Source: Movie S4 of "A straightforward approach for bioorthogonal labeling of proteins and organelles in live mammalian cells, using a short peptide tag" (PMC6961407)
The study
The authors test a 14-residue peptide tag (GCE-tag) carrying a non-canonical amino acid, to which a small fluorescent dye is attached in living cells. They apply it to markers of different organelles.

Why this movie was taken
It is part of the lysosome labelling tests. A COS7 cell expresses the lysosomal marker Lamp1 with the GCE-tag, labelled with the dye SiR-tetrazine, and is filmed in 120 µM chloroquine, a lysosome inhibitor. The single grey channel is SiR fluorescence; the tag on Lamp1 faces the lysosome lumen. Non-specific staining of the nucleus is a known background of this labelling method and does not report Lamp1. Each frame is a maximum projection of 20 spinning-disk confocal slices. The printed clock runs from 0 to 3 h; the caption gives 10 min intervals, though the file seems to hold more distinct frames than that implies. Scale bar 10 µm.

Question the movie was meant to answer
Do the number, size, brightness or position of the Lamp1-labelled structures change during 3 h in chloroquine, and if so how and when?

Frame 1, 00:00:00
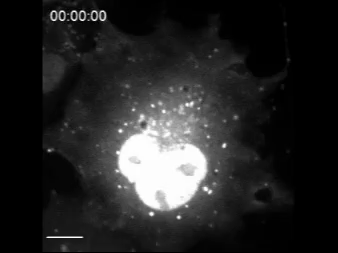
Lysosomes are the acidic, degradative end station for endocytosed and autophagic cargo. A V-ATPase acidifies them, and Lamp1, a heavily glycosylated protein that spans their membrane, also occurs on late endosomes and, in transit, in the Golgi. Microtubule motors carry them between the cell centre and the edge. Chloroquine is a weak base that is protonated and trapped inside acidic compartments; in other cells this raises luminal pH, draws in water, slows degradation and hampers autophagosome-lysosome fusion. The experiment asks whether this COS7 cell's Lamp1 compartments swell, multiply, brighten or move as a result.

At clock zero the compartments look small and discrete: puncta of about 1 µm or less, with few resolvable as rings. They are densest beside the indentation of the lobed nucleus, over a hazier patch that is probably Golgi and microtubule-organising centre, while sparser puncta reach the periphery. This is a typical resting distribution. A few dark, round vacuoles already lie among them; their identity is unclear, and they give a baseline for later swelling. The saturated nucleus, with nucleoli excluded, is non-specific dye retention, and it hides any lysosomes above or below it in the projection. How long chloroquine has already been present is not shown.

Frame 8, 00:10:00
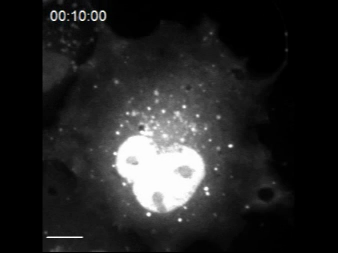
The Lamp1 compartments are still being moved around the cell, but they have not visibly swollen. Beside the nuclear indentation, the arrangement of puncta has largely changed. Motor-driven transport can carry a lysosome several micrometres in seconds, so ten minutes allows many runs, and individual organelles cannot be matched here. Other puncta appear to stay: the close pair flanking the nucleus has only turned slightly, and two beside the nuclear edge opposite the indentation keep roughly their places, probably tethered or pausing. Puncta are still densest near the nucleus, with a typical width of about 0.8 µm, close to the resolution limit, and no gain in number or brightness.

The dark vacuole touching the nucleus persists without growing. This does not show that chloroquine is inactive: in retinal pigment epithelial cells a lower dose reduced lysosomal acidity at 1 h, whereas enlargement was measured after a day or more (PMC10411645), and Lamp1 does not report pH.

The cell's surroundings also change. A thin sheet, most probably a lamella of the neighbouring cell rather than of this one, spreads into the gap between them and leaves a small round hole, so the gap closes mainly from outside.

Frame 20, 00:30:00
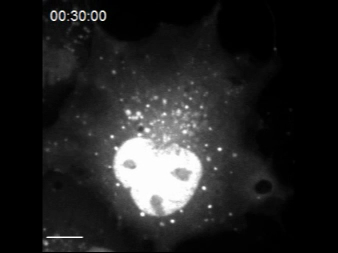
More Lamp1 compartments can now be resolved beside the nuclear indentation, and some are gathering. On that side of the nucleus about 70 puncta stand out at 30 min, against 50 to 60 in the first 10 min; the rise is already under way at 20 min, while the few on the opposite side remain about 13 to 17. Their typical width stays near 0.8 µm, which argues against a simple focus change. Inward transport, Golgi exit of labelled Lamp1, slowed turnover or the separation of crowded organelles could all contribute, so this is not yet proof of more lysosomes. Several brighter puncta form a small group on the flank of the cluster next to the dark vacuole; they may be docked, fusing or merely neighbours.

Individual organelles still show no general swelling, and the dark vacuole by the nucleus has not enlarged. Motility persists. The close pair flanking the nucleus appears to have drifted apart, from about 1.5 to 5 µm over 20 min, so it was not lastingly tethered as I suggested; that net rate is far below a sustained motor run, fitting intermittent or constrained movement. The cell margin keeps reshaping, drawing one edge into a pointed extension.

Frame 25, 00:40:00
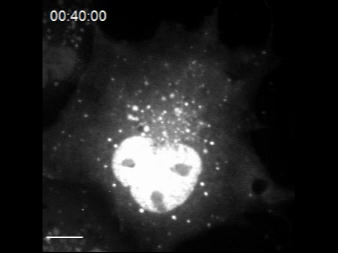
Some Lamp1 compartments beside the nucleus are consolidating into fewer, larger bodies, the first hint of enlargement. The group on the vacuole-side flank of the juxtanuclear cluster, several separate puncta at 30 min, now appears as one rounder, brighter body of about 1.5 µm and an elongated one of about 3 µm that is probably a row. The compartment touching the dark vacuole also looks somewhat bigger, from about 1.4 to 1.6 µm. Late endosomes and lysosomes normally fuse and exchange content, and chloroquine could favour enlargement by retaining water and undegraded cargo. However, close packing within the projection could look the same, and the change is local: most puncta remain about 1 µm or less without resolvable rings, and the number resolved near the nucleus does not rise further.

Neither dark vacuole grows. The pair flanking the nucleus, if it is the same two organelles, is now about 3 µm apart rather than 5, so its earlier separation was not steady drift but part of back-and-forth movement. The pointed extension at the cell margin has shortened by about 1.5 µm.

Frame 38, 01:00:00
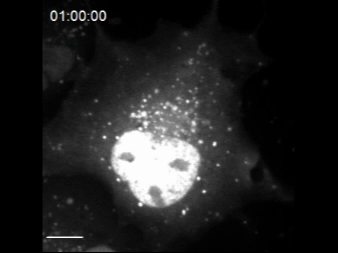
The Lamp1 compartments keep rearranging, and the enlargement suggested at 40 min holds only for a few bodies. The elongated body on the vacuole-side flank is resolved into separate puncta at 50 min, two of them bright and round, and these pack into a row by 60 min. This fits reversible clustering or brief docking for the row as a whole, but a bright body of about 1.5 µm can be followed within it, so one enlarged or fused compartment, or a very tight pair, remains possible. The compartment beside the nuclear-side dark vacuole also persists: by 60 min it has moved about 1 µm with the nuclear edge and still lies there with its smaller neighbour, while the vacuole itself is barely visible.

The nucleus shifts by about 1 µm toward the cluster, and several perinuclear puncta shift with it, so part of their displacement is shared cytoplasmic movement. The cell margin facing the larger vacuole draws in by nearly 3 µm over the same 20 min. Two puncta near the opposite nuclear edge now sit almost in contact, either docked or merely passing.

After an hour, most compartments remain around 1 µm or less without resolvable rings, and the number resolved stays close to its 30 min level. Any general swelling is still too small to detect here.

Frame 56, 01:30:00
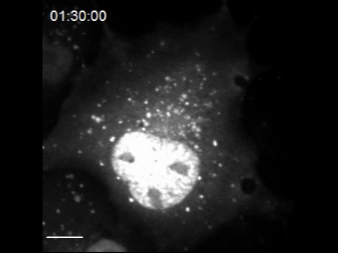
Some Lamp1 compartments are moving outward, still without general swelling. The row on the vacuole-side flank spreads into separate puncta by 70 min; by 80 min a small cluster lies about 10 µm farther toward the cell edge and remains there at 90 min. If these are the same organelles, the net rate suggests intermittent, probably kinesin-driven transport. The brightest body of the row stays beside the nucleus through 90 min, between about 1.3 and 1.7 µm wide, so neighbours in one cluster can be moved differently. Other puncta remain around the haze, with a typical width near 0.8 µm and only a slight further rise in the number resolved.

The dark vacuole by the nucleus is distinct again from 70 min, flanked by Lamp1 puncta, so its dimming at 60 min was not loss. Near the margin, a dim, flattened space that has been visible since the start sharpens into a rounder vacuole by 70 min. The larger marginal vacuole becomes rounder by 90 min but does not grow, staying at 3.5 to 4 µm. Neither has a clear Lamp1 rim, so macropinosomes or other Lamp1-poor vacuoles are more plausible than swollen lysosomes.

The nuclear indentation, about 2 µm deep at 60 min, flattens to less than 1 µm by 80 min, perhaps through altered cytoskeletal force or a slight rotation.

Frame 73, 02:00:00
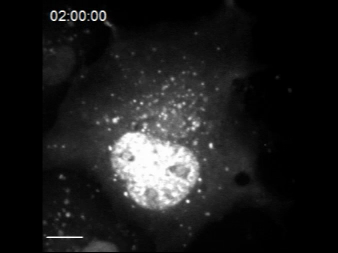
The Lamp1 compartments stay mobile, and the population remains one of many small puncta rather than a few swollen ones. By 120 min small puncta surround the juxtanuclear haze, probably Golgi, but they do not reach farther out as a group: about nine in ten of those on this side still lie within 20 µm of the nuclear edge, as at the start. At 110 min a round, rather dim body lies well outside the cluster toward the cell edge, about 2 µm wide at half its height, the broadest Lamp1-positive structure so far. It is not recognisable at 120 min, so it may have been a swollen endolysosome that moved or split, a tight cluster, or a particle passing above the cell.

By 100 min a compact body of about 1.3 µm lies about 5 µm closer to the nucleus than the outlying cluster of 90 min, and stays there to 120 min, when a small neighbour touches it. If it came from that cluster, the transport was reversible and its members had fused or packed tightly.

The second marginal vacuole fades where the cytoplasm thins; the larger one stays near 4 µm without a Lamp1 rim. The nuclear stain and diffuse haze have dimmed, the haze by roughly a third, while the brightest puncta keep most of their contrast, so the loss is mainly of diffuse dye, with some bleaching possible.

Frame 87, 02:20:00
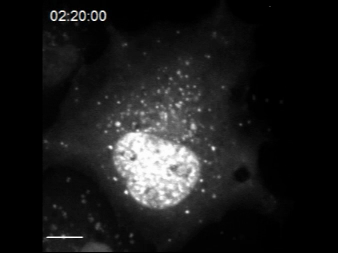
One Lamp1 compartment persists as a distinct bright body, while the population as a whole still does not swell. The compact body on the vacuole-side flank, irregular at 120 min when a neighbour touched it, is round again at 130 and 140 min, still about 1.3 µm wide. Followed from 100 min, it has therefore neither grown nor broken up, which suits one compartment that briefly docks with others; a tight pair below the resolution could look the same. On the group's opposite flank several puncta draw into a brighter, elongated body of about 2 by 1.4 µm, at a place where a cluster of changing shape has been present since 80 min, so regrouping is as likely as fusion. Most others remain about 1 µm or smaller. The number resolved beside the nucleus is now about 80, roughly a third above the first 10 min.

Mobility is uneven: several puncta around the nuclear edge keep nearly the same places for 20 min, probably tethered or confined, whereas those in the juxtanuclear group and the periphery rearrange between time points.

The nuclear-side vacuole persists without enlarging, and the roughly 4 µm one near the margin still lacks a Lamp1 rim. The nuclear indentation stays shallow, about 1 µm deep, and the group follows this nearly straight nuclear edge.

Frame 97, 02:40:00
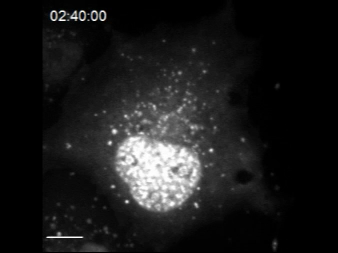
The Lamp1 compartments keep exchanging neighbours, and again only a very few look enlarged. The round body on the vacuole-side flank keeps a width of about 1.4 µm at 150 and 160 min, now an hour after it could first be followed. That makes a single compartment more likely, although lasting docking is not excluded. By contrast, the elongated body on the opposite flank is lumpy at 150 min and opens into a short row by 160, so it was probably a cluster rather than a fused organelle. Beside the nuclear edge away from the group, two puncta about 2 µm apart at 150 min probably become the touching pair seen at 160.

Many small puncta now trace chains and an arc around the juxtanuclear haze, perhaps lying along microtubules or the Golgi edge. The nucleus shifts about 1 µm away from them, so some displacement is shared, and its indentation remains shallow.

The vacuole near the margin flattens to about 5 µm across, still without a Lamp1 rim, suggesting deformation rather than lysosomal swelling. The second marginal vacuole is distinguishable again, inside thin cytoplasm.

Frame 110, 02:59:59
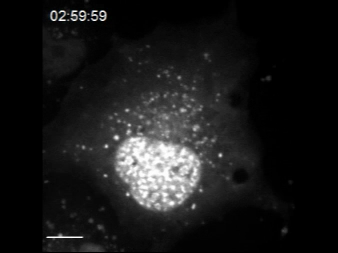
The Lamp1 compartments end the 3 h still mobile and mostly small, with only isolated candidates for enlargement. The chains and arc around the juxtanuclear haze have dispersed by 170 min, so they were a passing arrangement. The round body on the vacuole-side flank remains about 1.3 µm, 80 min after it could first be followed, and has moved nearly 2 µm; its persistence as a unit further supports a single compartment. On the opposite flank the cluster stays elongated, about 2 by 1.3 µm at 170 and 180 min, without rounding up, so tight packing is as likely as fusion. A bright punctum beside the nucleus moves about 2.5 µm outward by 170 min, then barely shifts, fitting a run followed by a pause.

The marginal vacuole rounds up to about 4 µm, still without a Lamp1 rim. The second one remains inside the cytoplasm, so it is a vacuole rather than a gap at the margin.

Overall, chloroquine coincides with constant regrouping and with more resolvable puncta beside the nucleus than in the first 10 min, but not with general swelling or brightening. The count levels off in the last hour and slips slightly by 180 min; without an untreated cell, neither it nor the motility can be attributed to the drug.

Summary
Lysosomes and late endosomes, marked by Lamp1, receive endocytic and autophagic cargo, travel along microtubules and exchange content by docking, fusion and fission. Chloroquine becomes trapped in acidic compartments; in other cells it reduces lysosomal acidity within an hour and enlarges lysosomes over a day or more (PMC10411645, lower dose). Here, compartments start clustered beside the nuclear indentation, around a probable Golgi and microtubule-organising centre, with a typical width of 0.8 µm, near the resolution limit.

Between 10 and 30 min more puncta become resolvable beside the nucleus. At 30–40 min some gather into larger bodies; an elongated one separates again by 50 min, but bright bodies of about 1.5 µm persist to about 80–110 min. By 80–90 min a few puncta lie farther out. A broad body at 110 min is not recognisable by 120. A body of about 1.3 µm can be followed from 100 to 180 min without growing. Meanwhile the nuclear indentation flattens and the cell margin draws in. Lamp1 compartments thus keep moving and regrouping without general swelling.

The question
The movie answers it partly. Position: individual puncta rearrange at every time point, but the population does not spread; about nine in ten on the indentation side stay within roughly 20 µm of the nuclear edge throughout. Number: resolvable puncta there rise from 50–60 (0–10 min) to about 70 by 30 min and 80 at 130 min, then level off, while the opposite side stays near 15. Separation of crowded organelles could contribute, so more lysosomes are not proven. Size: typical width changes little (0.8 to 0.85 µm), with a few candidates of 1.3 to 2 µm. In untreated cells of another line lysosomes measured about 0.5 µm, and osmotically swollen ones appeared as 1.3 µm Lamp1 circles (PMC3908945); no such population appears here. Brightness: the brightest puncta lose about a sixth of their contrast while the diffuse haze loses over 40%, so there is no gain, but bleaching or dye loss limits this measure. The study's CD63 movie of a COS7 cell, with no drug mentioned, also shows regrouping and some bodies above 1.2 µm, so neither needs chloroquine. One cell, no matched control and unknown prior exposure prevent attribution.

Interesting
1. The nucleoli are sharply excluded until about 100 min, partly filled from 110–120 and barely distinct at 180, as the nucleus becomes granular. Nucleolar stress is unlikely to come from the drug: amodiaquine blocks rRNA synthesis, but chloroquine left nucleolar structure and rRNA precursor intact in the same study (PMC7205879). Dye redistribution or loss of saturation is more likely. Low confidence; image a nucleolar marker such as fibrillarin, with and without drug.

2. The marginal vacuole stays near 4 µm and lies about 5 µm closer to the nucleus by 180 min, without a visible Lamp1 rim; the margin on that side had drawn in about 6 µm by 50 min, so retraction may have carried it. It may be a macropinosome that fails to mature, perhaps because fusion is impaired, though it predates the first frame. Moderate confidence in the behaviour, low in identity; test with fluid-phase dextran, Rab5 and Rab7.

3. The nuclear indentation facing the Lamp1 cluster shrinks from about 4 µm deep at the start to 2 µm by 30–60 min and 0.6 µm by 90 min, then stays near 1 µm. Reduced centrosomal or cytoskeletal force could explain this, or rotation. Moderate confidence in the shape change, low in cause; image lamin, microtubules and actin in 3D, and perturb dynein or myosin.

